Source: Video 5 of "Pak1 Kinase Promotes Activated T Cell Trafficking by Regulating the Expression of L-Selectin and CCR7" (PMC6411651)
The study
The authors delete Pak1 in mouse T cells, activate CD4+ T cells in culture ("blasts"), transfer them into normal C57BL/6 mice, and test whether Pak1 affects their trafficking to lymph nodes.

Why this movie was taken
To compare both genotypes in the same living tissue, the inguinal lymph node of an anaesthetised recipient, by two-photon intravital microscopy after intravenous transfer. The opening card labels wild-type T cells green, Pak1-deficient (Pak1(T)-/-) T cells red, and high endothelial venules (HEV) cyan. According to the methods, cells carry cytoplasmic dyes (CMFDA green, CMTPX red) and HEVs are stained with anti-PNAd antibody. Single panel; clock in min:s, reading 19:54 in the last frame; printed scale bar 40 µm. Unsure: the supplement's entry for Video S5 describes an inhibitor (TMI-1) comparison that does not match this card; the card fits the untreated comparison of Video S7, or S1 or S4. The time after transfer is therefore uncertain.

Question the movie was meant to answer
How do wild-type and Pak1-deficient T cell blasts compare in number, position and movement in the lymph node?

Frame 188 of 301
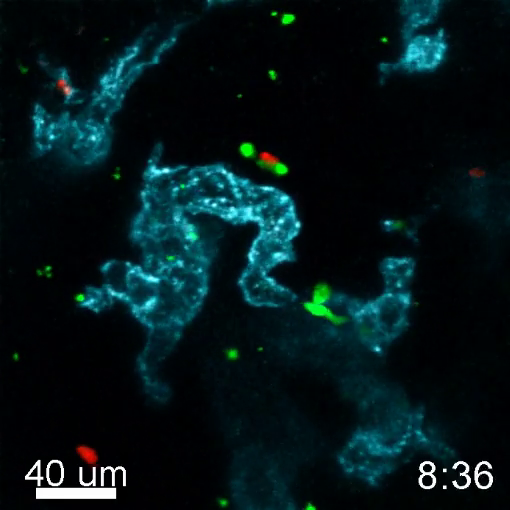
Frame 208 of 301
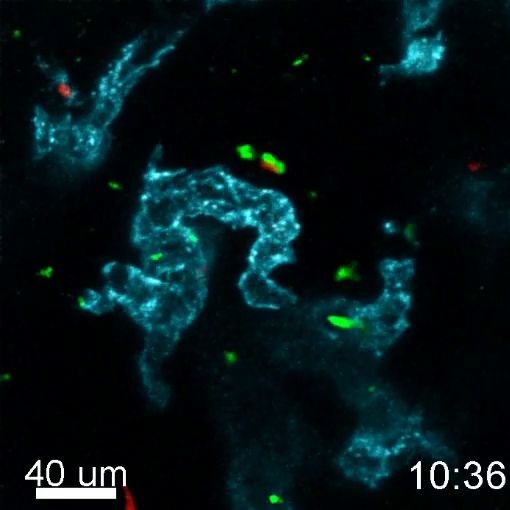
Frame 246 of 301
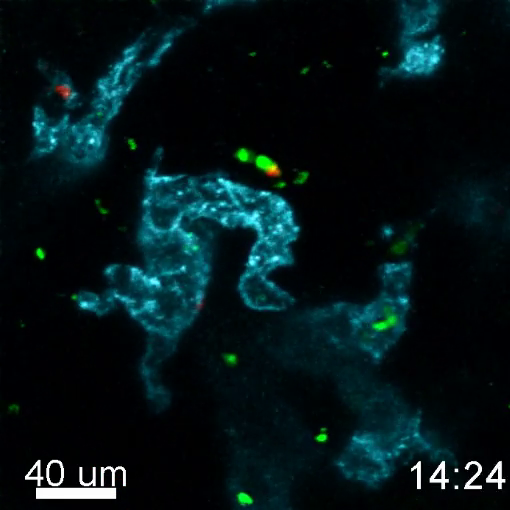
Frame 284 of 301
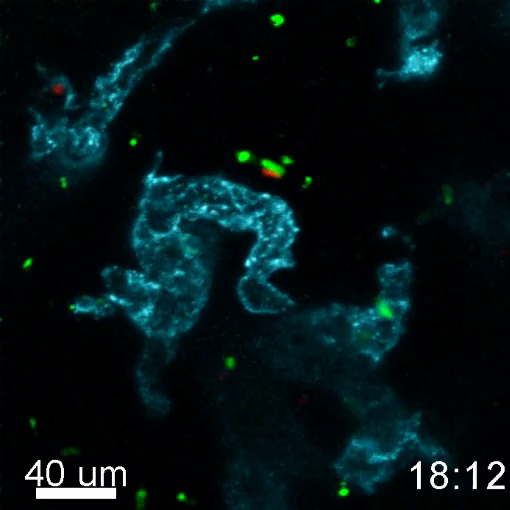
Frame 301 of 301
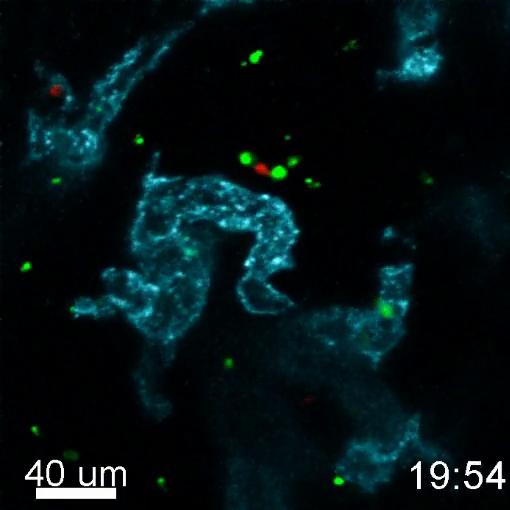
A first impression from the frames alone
Mutant and wild-type partner may orbit each other repeatedly, in one direction, about every 4 minutes. The notes describe place-swapping but not its order. For about 8 min the mutant sits between the two wild-type cells. It then reaches the partner's outer end at 9:36, about 13:00-13:54, and 17:18, and is back between the cells at 11:18, 15:36 and 19:00, so the interval is near 4 min. The inward passes at 10:24, 14:42 and 18:06 all show the mutant on the HEV-facing side, while the outward passes that can be judged (8:36 and, less clearly, 13:00) look to be on the far side. That suggests circling in one sense rather than random jostling. Inference: two motile T cells trapped in one pocket, or crawling round one dendritic or reticular cell, could chase each other. Only about three cycles are seen, in projection and sparsely sampled, so chance is possible.

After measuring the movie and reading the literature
Two neighbouring T cells keep swapping places
Beside a lymph-node blood vessel, one Pak1-deficient and one normal T cell kept their order for nine minutes and then traded places six times at fairly even intervals, turning the same way for two full turns before reversing.

The proposed one-way orbit does not hold, and everything here rests on one pair of cells in one movie without depth information. What does hold is that the two cells trade places six times.

Three transferred T cells sit in a row about 10 µm outside the PNAd-stained wall of a curved venule. For nine minutes the Pak1-deficient cell stays between two wild-type cells. Then it and the outer wild-type cell begin to exchange places, until the film ends.

Tracking every distinct frame gives swaps at 9.2, 10.8, 12.7, 15.0, 16.7 and 18.5 min, spaced 1.6 to 2.3 min, so a cycle takes about 3.7 min. In all six, one cell goes out as the other comes in, and their midpoint barely moves. Both speed up while the third cell does not, which argues against drift or tissue motion. The result does not depend on segmentation threshold. The film repeats 38 pictures under a running clock, so times are approximate.

Direction: the first four passes turn clockwise, two complete turns. In the next outward pass, frames 262 to 271, the mutant cell goes along the vessel-facing side, whereas the two earlier outward passes were on the far side. The pair unwinds half a turn, then winds back. Five of six half-turns in one sense is compatible with chance (p = 0.22).

The likeliest reading is that two motile blasts at one small site crawl past each other. The images show elongated cells lying side by side. The site, true contact and cause are inferred: stroma and dendritic cells are unlabelled. Circling an unlabelled cell, or overlap at different depths, remains possible. The pair was also close early on without swapping, so closeness alone is not enough.

Five even intervals hint at an oscillation, but the simple null models used are too lenient, so regularity is a lead only.

No repeat was verified in four other movies. This is weak evidence: the detector missed one colour in two of them, one had few cells, and Video 4 was too crowded. There it listed similarly large turns, of which the one inspected for this was not a swapping pair.

The source paper's four main figures and the text read cover numbers, speed, arrest, meandering and transmigration; supplementary figure panels could not be viewed. The nearest opened paper describes lymphocytes crawling in the perivascular channel and leaving at shared sites (PMC9715433), without pair exchange in the passages read. Nothing here bears on Pak1. It is a real single-case behaviour of modest interest.

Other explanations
(1) Strict one-way orbit, as first proposed: about 5%. Five of six half-turns agree, one clearly reverses; p = 0.22. Only a 3D path quite unlike the projection could save it.
(2) Both cells crawling round an unlabelled dendritic or reticular cell: about 20%. Fits the fixed midpoint and published dendritic-cell-covered exit sites near HEVs. Against: centroids pass within 2-4 µm in projection, leaving little room unless that cell lies above or below. Needs a marker; untested.
(3) Cells at different depths that overlap only in projection: about 13%. For: yellow overlap at frames 102 and 264-269. Against: six mutual exchanges and closely fitting outlines. Needs z-stacks; untested.
(4) Artefact (drift, duplicates, label mix-up): about 2%. Drift up to 16.6 px cancels in relative position; the colours are distinct; threshold-independent. Duplicates affect timing only.
(5) A Pak1 effect: untestable with one mixed pair.

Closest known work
PMC9715433 (opened, passages read) is the nearest: T and B cells crawl in the perivascular channel of HEVs and leave at shared hot spots, often covered by CD11c+ dendritic cells. Same: lymphocytes lingering beside an HEV. Differs: no pairwise exchange or rotation in the passages read, and more than half of those cells travel 50-350 µm. What is left as new: six timed exchanges in one static pair.
Not opened, abstracts only: PMC9943890, collective rotation of epithelial colonies, with confinement suggested as a trigger; PMC6143661, LFA-1/ICAM-1-dependent aggregation of activated CD8 T cells in tumours. Neither abstract reports place-swapping T cell pairs.

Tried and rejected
Strict one-way orbit: rejected by the reversal at frames 262-271. Segmentation artefact: rejected by four threshold pairs. Drift: rejected by relative positions and the slow third cell.
Regularity: CV as low as observed has p = 0.0005 against Poisson swaps, and 0 of 3000 first-order simulations matched the autocorrelation peak. Both nulls lack a minimum transit time and smooth motion, and the window was chosen after seeing the swaps, so both overstate significance. A confined two-particle null was not run.
Cross-movie search: it recovers the known pair but underestimates its turn (-571° against about -690°). In Video 4 it listed turns as large (ranges up to 586° in 22 pairs, median 202°), which would make large turning unremarkable if true. The one top hit inspected for this (net -382°, frames 181-256) did not show repeated exchange by eye, probably from identity switches; the other hits were not individually checked. Video 7 red doublet: one colour, swaps unreadable.

